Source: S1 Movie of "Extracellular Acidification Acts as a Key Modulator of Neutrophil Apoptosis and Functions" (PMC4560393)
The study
The authors purify neutrophils from human peripheral blood, place them in medium adjusted with HCl to acid pH or kept at pH 7.4, and test cell death, production of reactive oxygen species, polarization, chemotaxis and phagocytosis.

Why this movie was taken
It is part of the chemotaxis assay. Two panels are shown side by side, labelled pH 6.0 (left) and pH 7.4 (right). Cells are in a TAXIScan chamber with a chip 130 µm wide and 4 µm thick. Neutrophils were loaded in the lower reservoir and lined up, then 1 µl of the chemoattractant fMLP (1 µM) was added to the upper reservoir to form a gradient across the channel. The horizontal band between the dark lines is probably this channel; the paper does not identify the small rectangles in it. The images are greyscale, with no fluorescent marker described for this assay; 10× lens. The methods give one image every 30 s for 1 h; no clock is printed. A scale bar is at the lower right of each panel, its value not legible.

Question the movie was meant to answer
How do neutrophils migrate in an fMLP gradient at pH 6.0 and at pH 7.4, and do their paths, speed or shape differ?

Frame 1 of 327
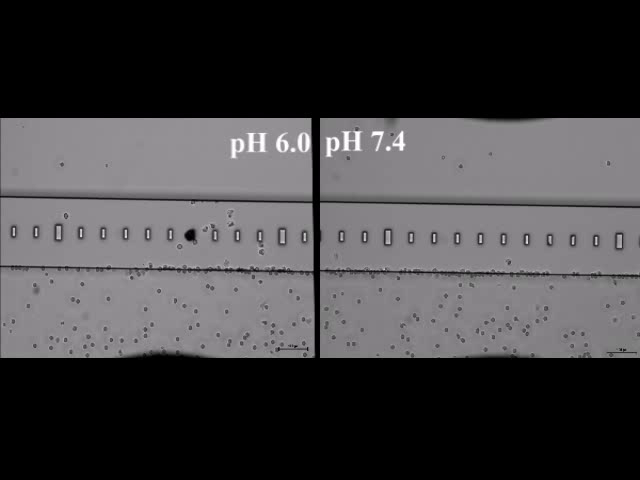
These are human neutrophils, blood phagocytes that find bacteria by crawling toward formylated peptides such as fMLP. In other work, fMLP binds the G-protein-coupled receptor FPR1. Gi signalling through PI3K and Rac then drives actin assembly into a leading edge on the side with more peptide, while RhoA and myosin II contract the rear. Here the peptide comes from the upper reservoir, so a cell reading the gradient should polarize and cross the channel upward. The channel is only 4 µm thick, less than a resting neutrophil's diameter, so entering it also means flattening. The experiment asks whether acid outside the cell, as found in inflamed tissue, changes sensing, polarity or motility.

At this moment the population is still at the start. In both panels neutrophils are lined up along the channel's lower edge, with a loose reserve of mostly compact, round cells in the lower reservoir. That shape suggests most are not yet polarized, though fine protrusions would be hard to resolve at this magnification. At pH 7.4 one clear cell and one faint one lie just inside the channel; at pH 6.0 several cells or small clumps are already there, some near or beyond the posts. These may be left from loading, so one frame cannot show that acid makes cells move sooner.

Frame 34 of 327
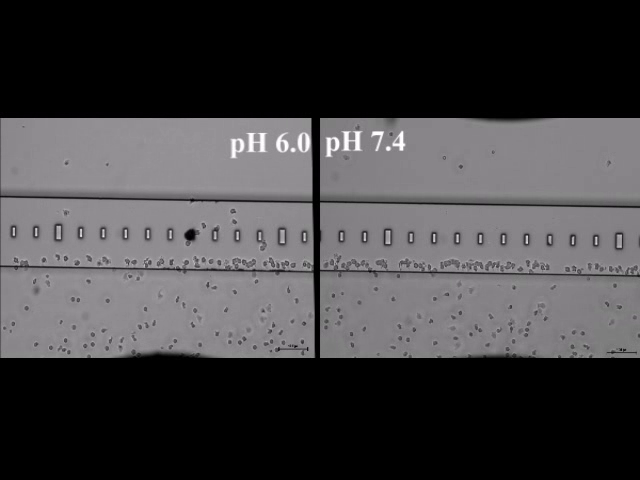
Neutrophils in both panels have begun to respond, leaving the channel's lower edge and entering the gap toward the fMLP. The row becomes a band one to three cells deep, creeping upward steadily rather than in a burst, and its front is still well short of the posts. Bulk flow is an unlikely cause, because the lone cell ahead of the row at pH 7.4 hardly moves while the band closes on it. That cell's stillness also fits a loading leftover. Active crawling is therefore more likely, probably driven by FPR1 signalling to actin at the up-gradient side. Cells inside the gap look broader, as expected if they flatten to fit 4 µm.

In the reservoir, particularly at pH 7.4, some round cells turn pale, irregular or elongated. They are probably spreading and polarizing as peptide reaches them, though contact with the glass could also do this.

So far acid has not prevented the start of migration: the two bands have advanced similarly, though the pH 6.0 band is sparser in places.

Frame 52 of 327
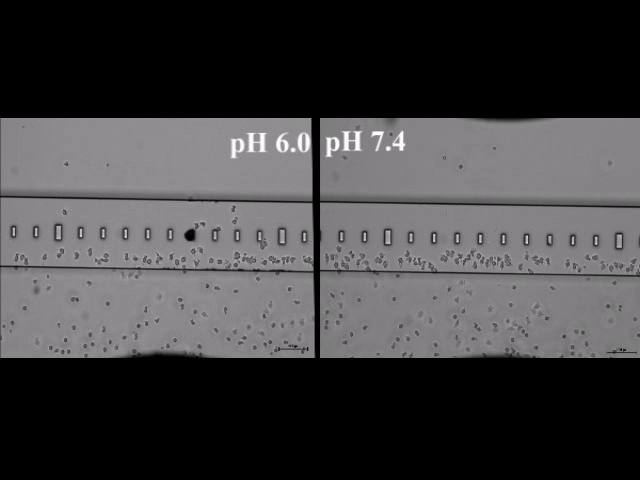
The neutrophils are now crawling as individuals, so the band is breaking up. At both pHs nearly the whole row has moved farther up-gradient and a gap has opened behind it. It has also become deeper, because the fastest cells pull ahead while others linger near the edge. At pH 7.4 several cells trail a thin thread pointing back toward the reservoir, probably a stretched uropod or retraction fibre. Front and rear are then aligned with the gradient, as expected if actin pushes up-gradient while myosin II retracts a still-adherent rear. Uneven speeds could reflect differences in receptor signalling, adhesion or crowding.

At pH 6.0 the cells that began inside the channel do not share one motion. The cell beside the dark obstruction climbs about 10 µm to its shoulder and another slips in beneath it, while a clump by a post and two cells in the far half hardly shift. Such unequal movement argues against flow, and shows that some of these early cells are motile while others are stuck or unresponsive. In the reservoir, pale spread cells change outline with little net travel, perhaps because the gradient is shallow there.

Acid has still not stopped directed migration. The fronts are similar, each about 35 µm into the channel, with pH 7.4 more crowded.

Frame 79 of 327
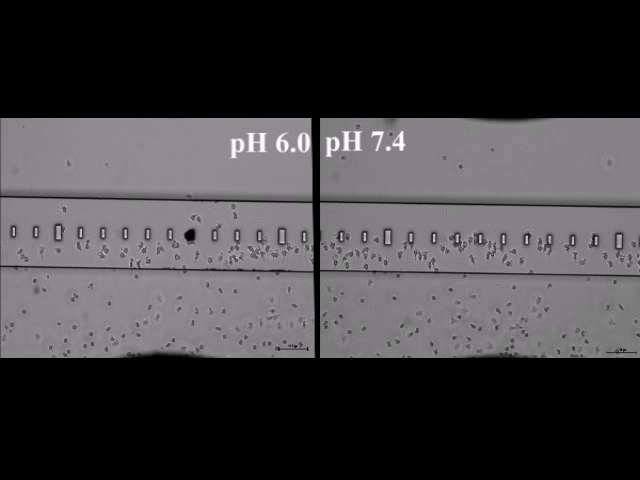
The pH 7.4 neutrophils are now pulling ahead as a group. The first row cells touched the posts at about the same time at both pHs, but at pH 7.4 many have followed, and some press against the posts or begin to slip between them. At pH 6.0 only a few have arrived: one slides up the flank of a large post, others lodge beneath the dark obstruction, and most of the row is still below the posts with stragglers near the edge. Acid thus appears to slow the bulk of the advance rather than abolish directional sensing. Other studies mostly report that acid inhibits neutrophil functions, including chemotaxis [PMC5329032]; a fall in cytosolic pH that weakens actin assembly or adhesion turnover is one possible route, but a different gradient or fewer cells in this chamber could also contribute.

At pH 7.4 more cells now trail long threads toward the reservoir while their bodies keep advancing, so detaching the adherent rear may limit speed. Their clusters on the posts probably reflect obstruction and earlier crowding, though LTB4 relay between neutrophils is possible. Two cells stay at the lower edge throughout, so not every cell responds at once.

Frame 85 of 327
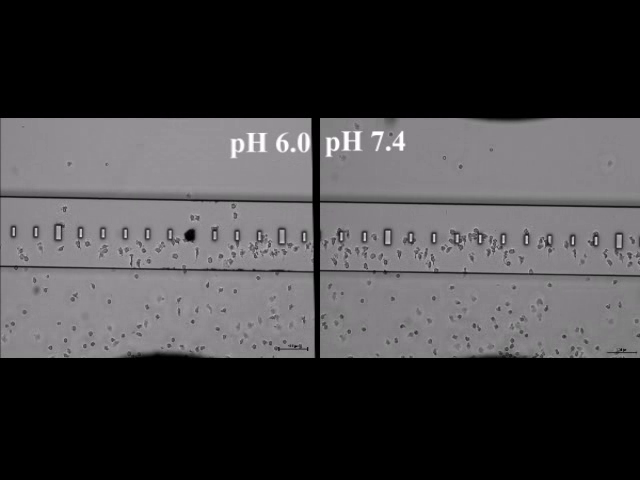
The pH 6.0 neutrophils are still reading the gradient, and more of the row is now joining its first arrivals at the posts. The early leader that slid up the flank of a large post rounds its far corner, a second cell lies against the base of a smaller post, and a cluster nearby edges into the gap. Acid therefore looks more like a delay of the group than a block, though this short interval cannot give a reliable speed.

At pH 7.4 the cells are farther along. More gather around and along the sides of the posts, but the far half of the channel remains empty. Crossing the row is probably slow because a cell must steer its actin-driven front around an obstacle while neighbours press in.

Thin trailing threads are visible at pH 6.0 too, so front–rear polarity and an adherent rear are not unique to pH 7.4. Reservoir cells in both panels keep bending and changing outline with little net travel, showing that active shape change alone does not produce directed migration.

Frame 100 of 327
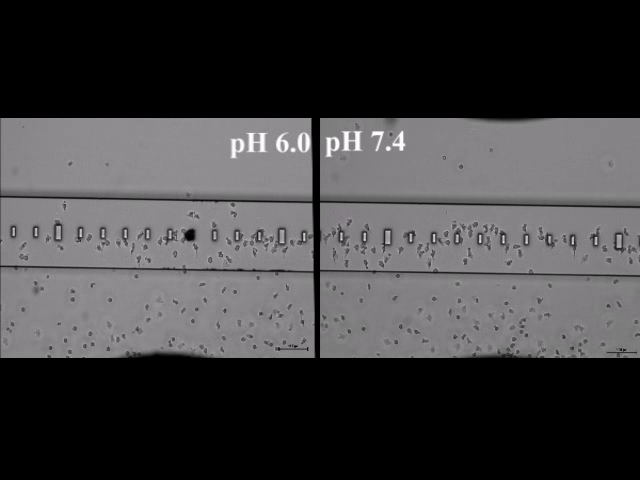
The pH 7.4 neutrophils are now getting past the posts, and the pH 6.0 cells still lag behind. At pH 7.4 the crowd around the middle posts opens into an arc of separate cells on the far side, about a third of the way to the upper edge. This loosening supports obstruction as the cause of the clusters, although it does not rule out LTB4 relay. Passage is uneven: one cell at the tip of a post keeps stretching and bending without advancing, perhaps because it still adheres there.

Another pH 7.4 cell, first caught at the lower edge, squeezes into the gap and climbs, while two edge neighbours stay put. Late entry shows that a cell waiting at the edge can still respond, so immobility alone does not prove unresponsiveness.

At pH 6.0 more cells gather at the post bases, some trailing threads, but few have clearly crossed. They remain polarized and move up-gradient, consistent with slower motility rather than lost sensing, though a different gradient remains possible.

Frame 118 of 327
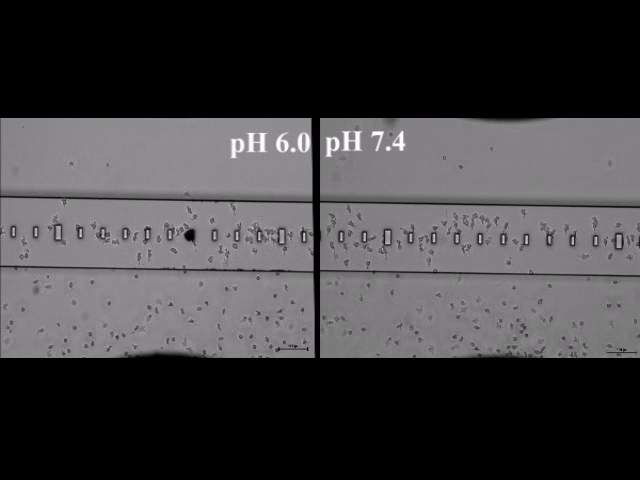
The pH 7.4 neutrophils are now crossing the far half of the channel, while most pH 6.0 cells are still working through the post row. At pH 7.4 one cell clears a post and climbs steadily, narrow and aligned with the gradient, until it nears the upper edge. The neighbouring arc advances much less over the same time. Its cells probably impede one another, though they may simply differ in motility or adhesion.

Below the posts, two pH 7.4 cells meet and stay together as an irregular, lobed pair that barely climbs, perhaps because contact or competing protrusions disrupt a single actin-driven front. The waiting edge cells remain still.

At pH 6.0 the crowd has risen from the post bases to their sides, and a few cells are emerging beyond, with stragglers below still trailing threads. Cells now at the upper edge had a head start, so they do not show fast migration in acid. Delayed but directed movement remains the better reading.

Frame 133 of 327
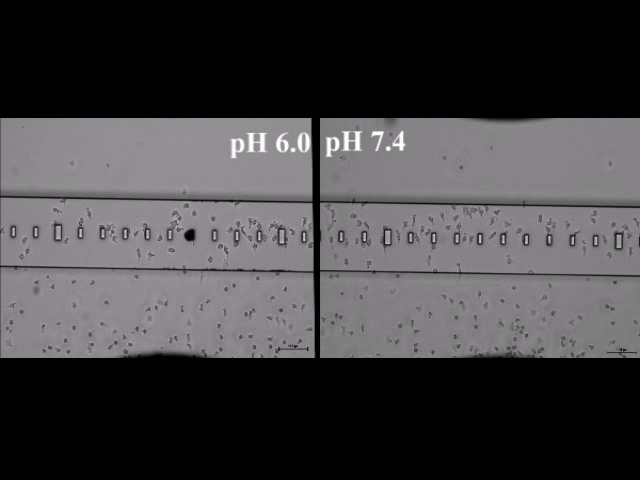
The foremost group of pH 7.4 neutrophils is now nearing the end of its climb, while many others are still between the posts and the upper edge. The arc above the middle posts rises until its foremost cells sit just short of that edge, narrow and side by side along the gradient. Crowding therefore delayed these cells without disorienting them. The leader already at the edge pauses there, perhaps because the gradient changes at the mouth or a flattened cell must reorganize to leave a 4 µm gap.

The lobed pH 7.4 pair climbs between the posts and separates, so any disruption from contact was temporary. Behind it, another cell squeezes in from the reservoir: its small body enters first, with a long thread still reaching back below the edge. Its front is probably pulling against a rear that remains attached or has yet to squeeze through.

At pH 6.0 more cells pass the posts and climb toward the peptide, but many remain around them and some lag below. Acid-exposed cells can thus still polarize and navigate obstacles, only later, though a gradient difference remains possible.

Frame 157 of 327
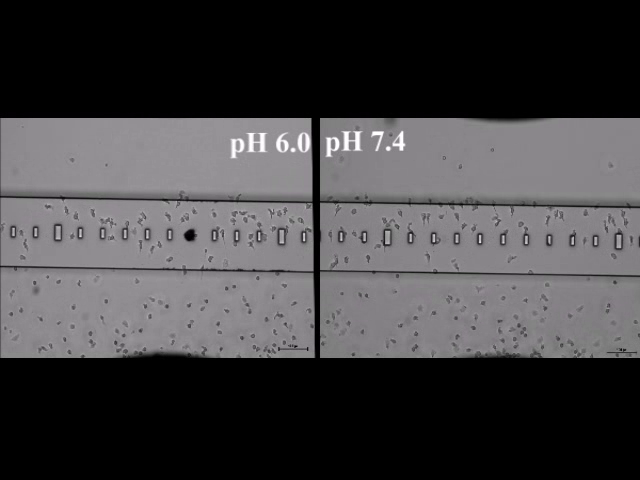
The pH 7.4 neutrophils are now collecting at the far mouth of the channel. The middle arc reaches the upper edge and spreads along it, while cells behind leave the posts and climb through the far half. Few clearly continue into the upper reservoir. Because many cells now stop there, the earlier leader's pause was probably not peculiar to that cell. The gradient may flatten beyond the mouth, high peptide may desensitize FPR1, or cells may need to reorganize as they leave the 4 µm gap.

At pH 6.0 the crowd around several posts loosens and fans into the far half, with a few more cells now at the upper edge. One pale, flattened cell stays beside a post as neighbours leave, perhaps held by adhesion. Acid-exposed cells are thus repeating the pH 7.4 sequence later, supporting slowed rather than lost chemotaxis.

More pH 7.4 cells squeeze in from below, so recruitment continues after the first wave.

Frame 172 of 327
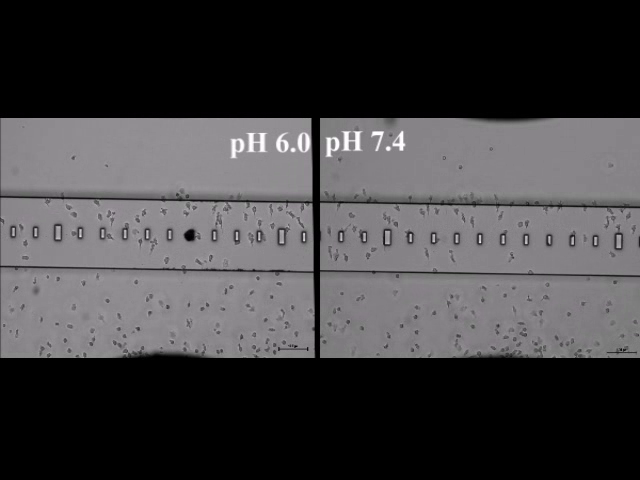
The pH 6.0 neutrophils are now making the far-half climb that the leading pH 7.4 group has completed. More have left the posts and are spread up toward the upper edge. Near one post, several stretch out and line up almost end to end, and another few form a column nearby. They may be following one another through relayed LTB4 or simply leaving by the same gap, and these frames cannot separate the two. Their elongation up-gradient shows that acid has not abolished polarity.

Not all acid-exposed cells are climbing at this point. The pale cell beside a post remains spread there, and another pale cell with a ruffled outline stays below the row, so strong adhesion, over-flattening or injury could be holding them.

At pH 7.4 the far half is thinning as cells gather along the upper mouth, and some do not stop at it: several leave the gap and reach one to two cell lengths into the upper reservoir. The mouth therefore slows cells more than it blocks them. One round pH 7.4 cell beyond the posts stays where it is, so stalling is not confined to acid. Near the lower edge, a cluster of late entrants loosens into separate cells that climb slowly, so contact again holds them together only temporarily.

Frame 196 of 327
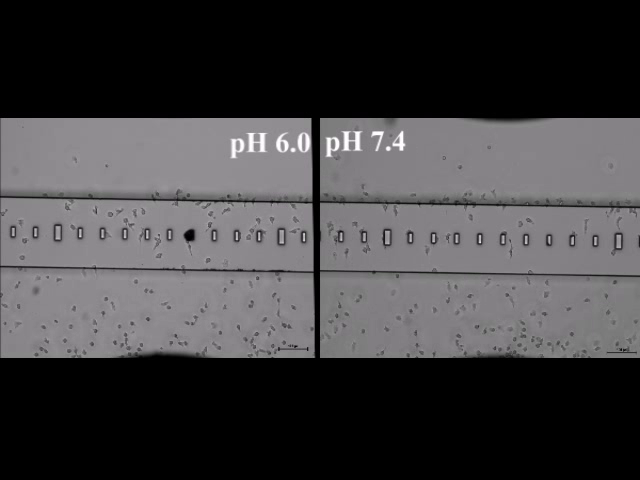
The pH 6.0 neutrophils are now starting to collect along the upper mouth, as the pH 7.4 cells did earlier. Cells thin out around the posts and spread below or along that edge, a few reaching about one cell length past it. The end-to-end column breaks into a compact cluster and then loosens, so its cells do not keep following one another, which weakens the case for a lasting relay.

The pale cell beside a post appears to give way to a long, up-gradient cell that then shortens above it. If this is the same cell, it was held only temporarily. Nearer the lower edge, one cell climbs steadily with its thread trailing, while a compact neighbour and the pale ruffled cell hardly move. Motility in acid therefore varies widely from cell to cell.

At pH 7.4 the far half has thinned to scattered cells and one cluster near the mouth, and those that have left the gap keep moving, the farthest now about 30 µm into the upper reservoir. They are still motile outside the confinement, perhaps following a shallower gradient there. Late entrants, including a long, thin cell leaving a post, still climb, so peptide sensing persists.

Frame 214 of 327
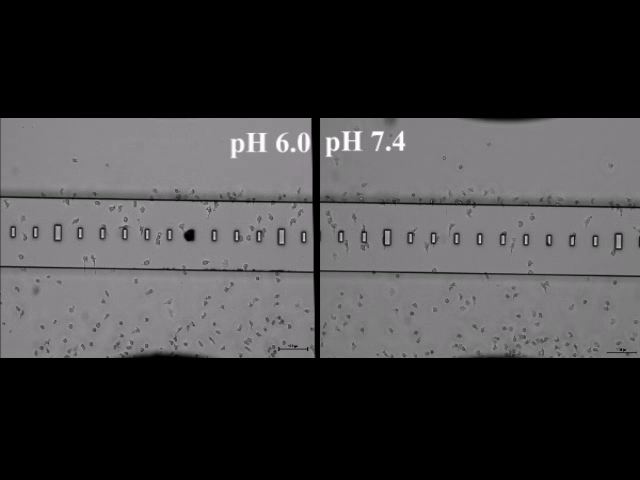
The acid-exposed neutrophils are still responding, but their behaviour is becoming more uneven. At pH 6.0 the cell that had climbed with a long tail draws that tail in beneath the dark obstruction in the post row, and a rounded body later appears on its far side. This is probably the same cell, steering round after freeing its rear. Two touching cells between neighbouring posts stretch and shorten together without advancing, so shape change is not producing net traction there, perhaps because contact or adhesion holds them.

Below that pair, a compact cell that had crept upward slips back and sideways by about one cell length. It may have lost a stable front or adhesion; flow is unlikely, because at the same time two new cells enter from below and climb, trailing threads. A second compact cell, near the pale ruffled one, hardly moves. Late recruitment is therefore not unique to pH 7.4.

Far-half cells at pH 6.0 keep thinning slowly toward and just past the upper mouth. At pH 7.4 the channel holds scattered late entrants and a few stalled cells, while the arrived cells spread slowly outward, some several cell lengths beyond the mouth.

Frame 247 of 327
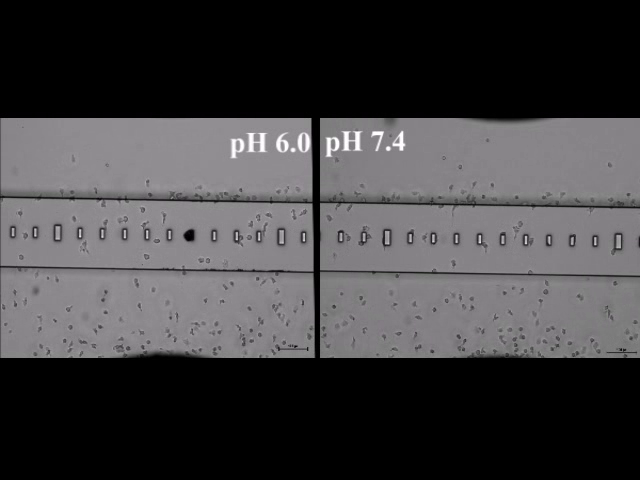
Acid-exposed neutrophils are still entering and climbing toward fMLP, but each spends its time differently. At pH 6.0 the cell that rounded the dark obstruction stretches up-gradient and soon reaches the upper mouth, so once free of the obstacle and its rear attachment it moves readily. The two touching cells between posts part: one pulls away and climbs while its partner stays compact. Contact was probably part of that stall.

Near the lower edge, a recent entrant climbs steadily to the base of a post. The cell that slipped back regains a little height and stops again. The other compact cell, beside the pale ruffled one, stays put and is joined by a newcomer from the reservoir, and the pale ruffled cell does not move. The two thread-trailing entrants climb and meet as a lobed pair, as happened earlier at pH 7.4.

At pH 7.4 a late entrant climbs from the edge to the posts at about 10 µm/min, against about 7 µm/min for the pH 6.0 entrant. That fits slower motility in acid, but rests on two cells. Another pH 7.4 cell stretches up-gradient and runs into the round cell that has sat beyond the posts, and its advance slows there.

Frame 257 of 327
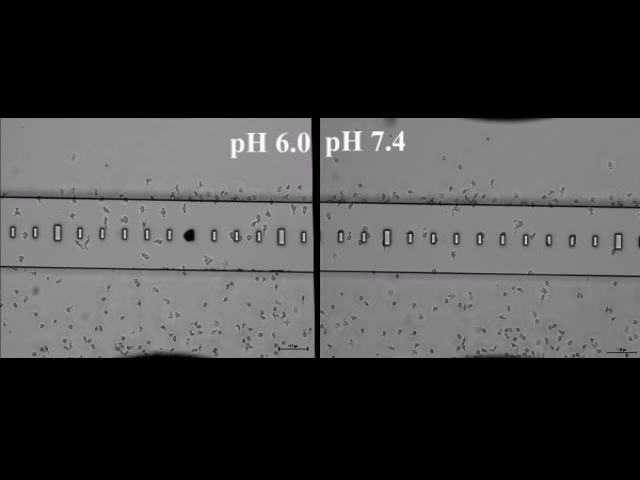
At pH 6.0 directed movement continues, but contacts and obstacles now shape much of it. The recent entrant, faced with a compact cell against one side of its post, slides beneath the base and starts up the other side. It has probably built a new actin-driven front there rather than lost direction. Near the lower edge, the compact cell and the newcomer close their gap and become one lobed pair with almost no climb, while the pale ruffled cell stays put. The earlier lobed pair of entrants does the opposite: it draws apart below a post into two stretched cells.

One acid-exposed cell turns round: it emerges from the upper mouth above the dark obstruction and moves back into the channel, lengthening as it goes. It may be the cell that recently arrived there. A flattening gradient or FPR1 desensitization could allow such a return, and a single reversal cannot show that acid causes it.

At pH 7.4 a late entrant keeps climbing below the posts and another starts up a post's flank. The cell that ran into the round one bends around it without gaining ground.

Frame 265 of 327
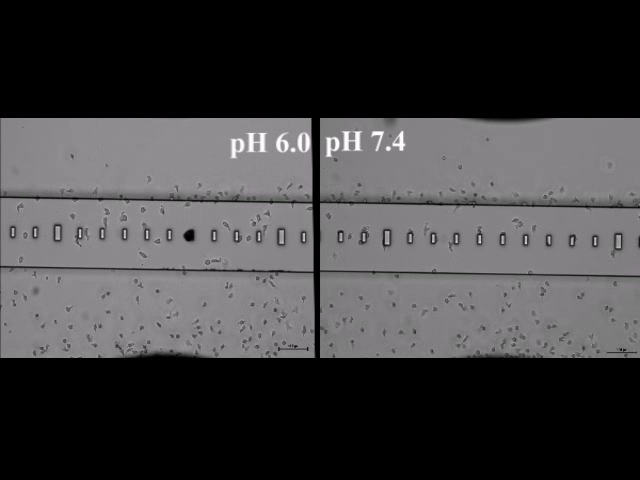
At pH 7.4 the remaining neutrophils still sense the peptide. One late cell climbs from below the posts to a post's base. Another slides up a post's flank, gathers at its tip and stretches upward, probably pushing an actin-rich front ahead while its rear still grips. Beyond the row, the cell pressed against the round, stationary one works its spread front around it with little net climb, while a smaller neighbour narrows and edges upward. Forming protrusions and gaining ground therefore remain separate steps. The waiting edge cell stays still.

At pH 6.0 the cell rounding a post continues up its side and clears the tip, so the obstacle diverted rather than stopped it. The cell that had come back down from the upper mouth shortens and returns to it, so its reversal was brief. The two entrants that parted take opposite sides of one post. Near the lower edge, the other lobed pair draws apart: one cell stays compact while its partner lengthens sideways, across the gradient, toward the pale ruffled cell. Contact or uneven adhesion could be pulling it off course. Acid thus still permits polarity, but polarity does not always align with the gradient.

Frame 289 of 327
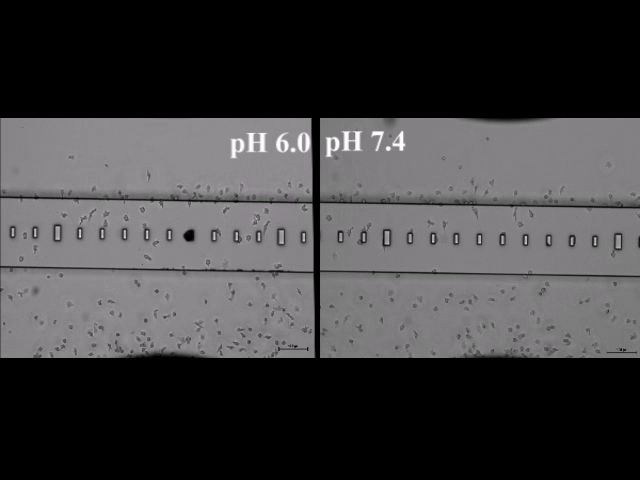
Neutrophils at both pHs can still turn stalled or misdirected polarity into a climb. At pH 6.0, the cell stretched across the gradient toward the pale ruffled cell bends up-gradient, reaches a post, rounds up, then extends along its side. Its sideways polarity was therefore temporary; peptide sensing probably rebuilt its actin-driven front once contact or adhesion eased. The cell that had rounded another post climbs on toward the upper mouth, and the two entrants that parted around a post both pass it and lengthen upward.

Other acid-exposed cells do not recover: the compact partner, the pale ruffled cell and two cells between posts remain in place. Another entrant squeezes in from below but ends lying along the lower edge.

At pH 7.4, the cell gripping a post tip releases, stretches and reaches the upper mouth. The cell that had been caught against the round one breaks away, pulls out long with a thread behind it and nears the edge, as does its smaller neighbour. The round cell stays behind, so it too is stalled, without acid. For the others, front and rear are coordinating again, perhaps as adhesions release. Acid still permits directed migration, but these few late cells cannot establish a speed difference.

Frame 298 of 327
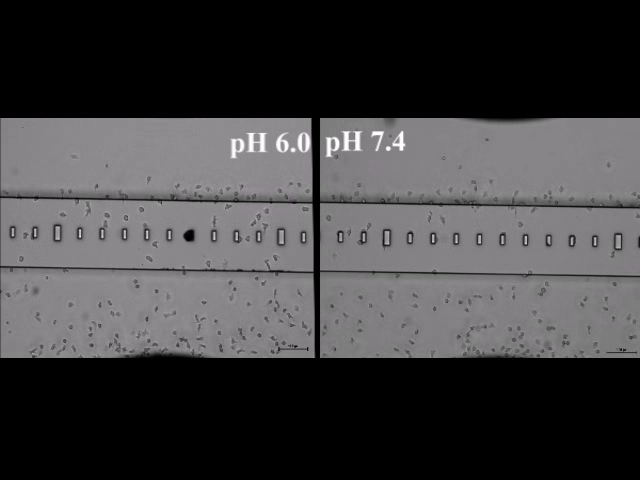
The acid-exposed neutrophils are still converting stalled contact into directed climbing. At pH 6.0 the cell along a post's side rounds its tip, gathers there, then lengthens up-gradient and comes free. Its actin-driven front has probably regained open space while myosin II pulls in the rear. The entrant that lay along the lower edge rounds up, lets go and climbs into the channel, so that pose was a pause during entry rather than a failure. Close behind, a second cell squeezes through the same stretch of edge, drawn out into a rod whose rear is still held at the opening.

Farther up, a clump beyond a post resolves into two cells that gain little ground, and a slender neighbour spreads its up-gradient end into a broad front over a narrow tail. It is clearly polarized but barely travels, perhaps because its rear still grips. The compact cell, the pale ruffled cell and the two between posts stay put.

At pH 7.4 the cells with long tails at the upper mouth shorten into the crowd there, completing their arrival, while two late cells above the posts edge upward only slightly.

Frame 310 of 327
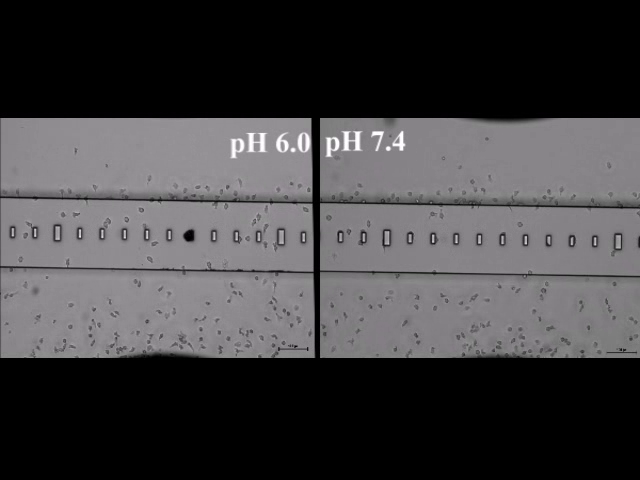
Some acid-exposed neutrophils still couple an actin-driven front to a contracting rear effectively, even this late. At pH 6.0 the two recent entrants climb steadily side by side, the second having pulled its rear through the edge, and both reach the bases of neighbouring posts without merging. The cell that had cleared a post tip first stretches very thin, then shortens upward and nears the upper mouth. This is probably myosin II hauling in the rear once its adhesions give way.

The slender cell shows the other outcome: its broad front folds down to a narrow teardrop while the tail stays pointing down-gradient, and its body gains no ground. A fading front may therefore matter as much as a gripping rear. The compact cell, the pale ruffled cell and the two between posts remain in place.

At pH 7.4 the two late cells above the posts only edge upward, the round cell beyond them stays put, and arrivals remain at or a few cell lengths past the mouth. Responsiveness in acid is thus preserved but uneven.

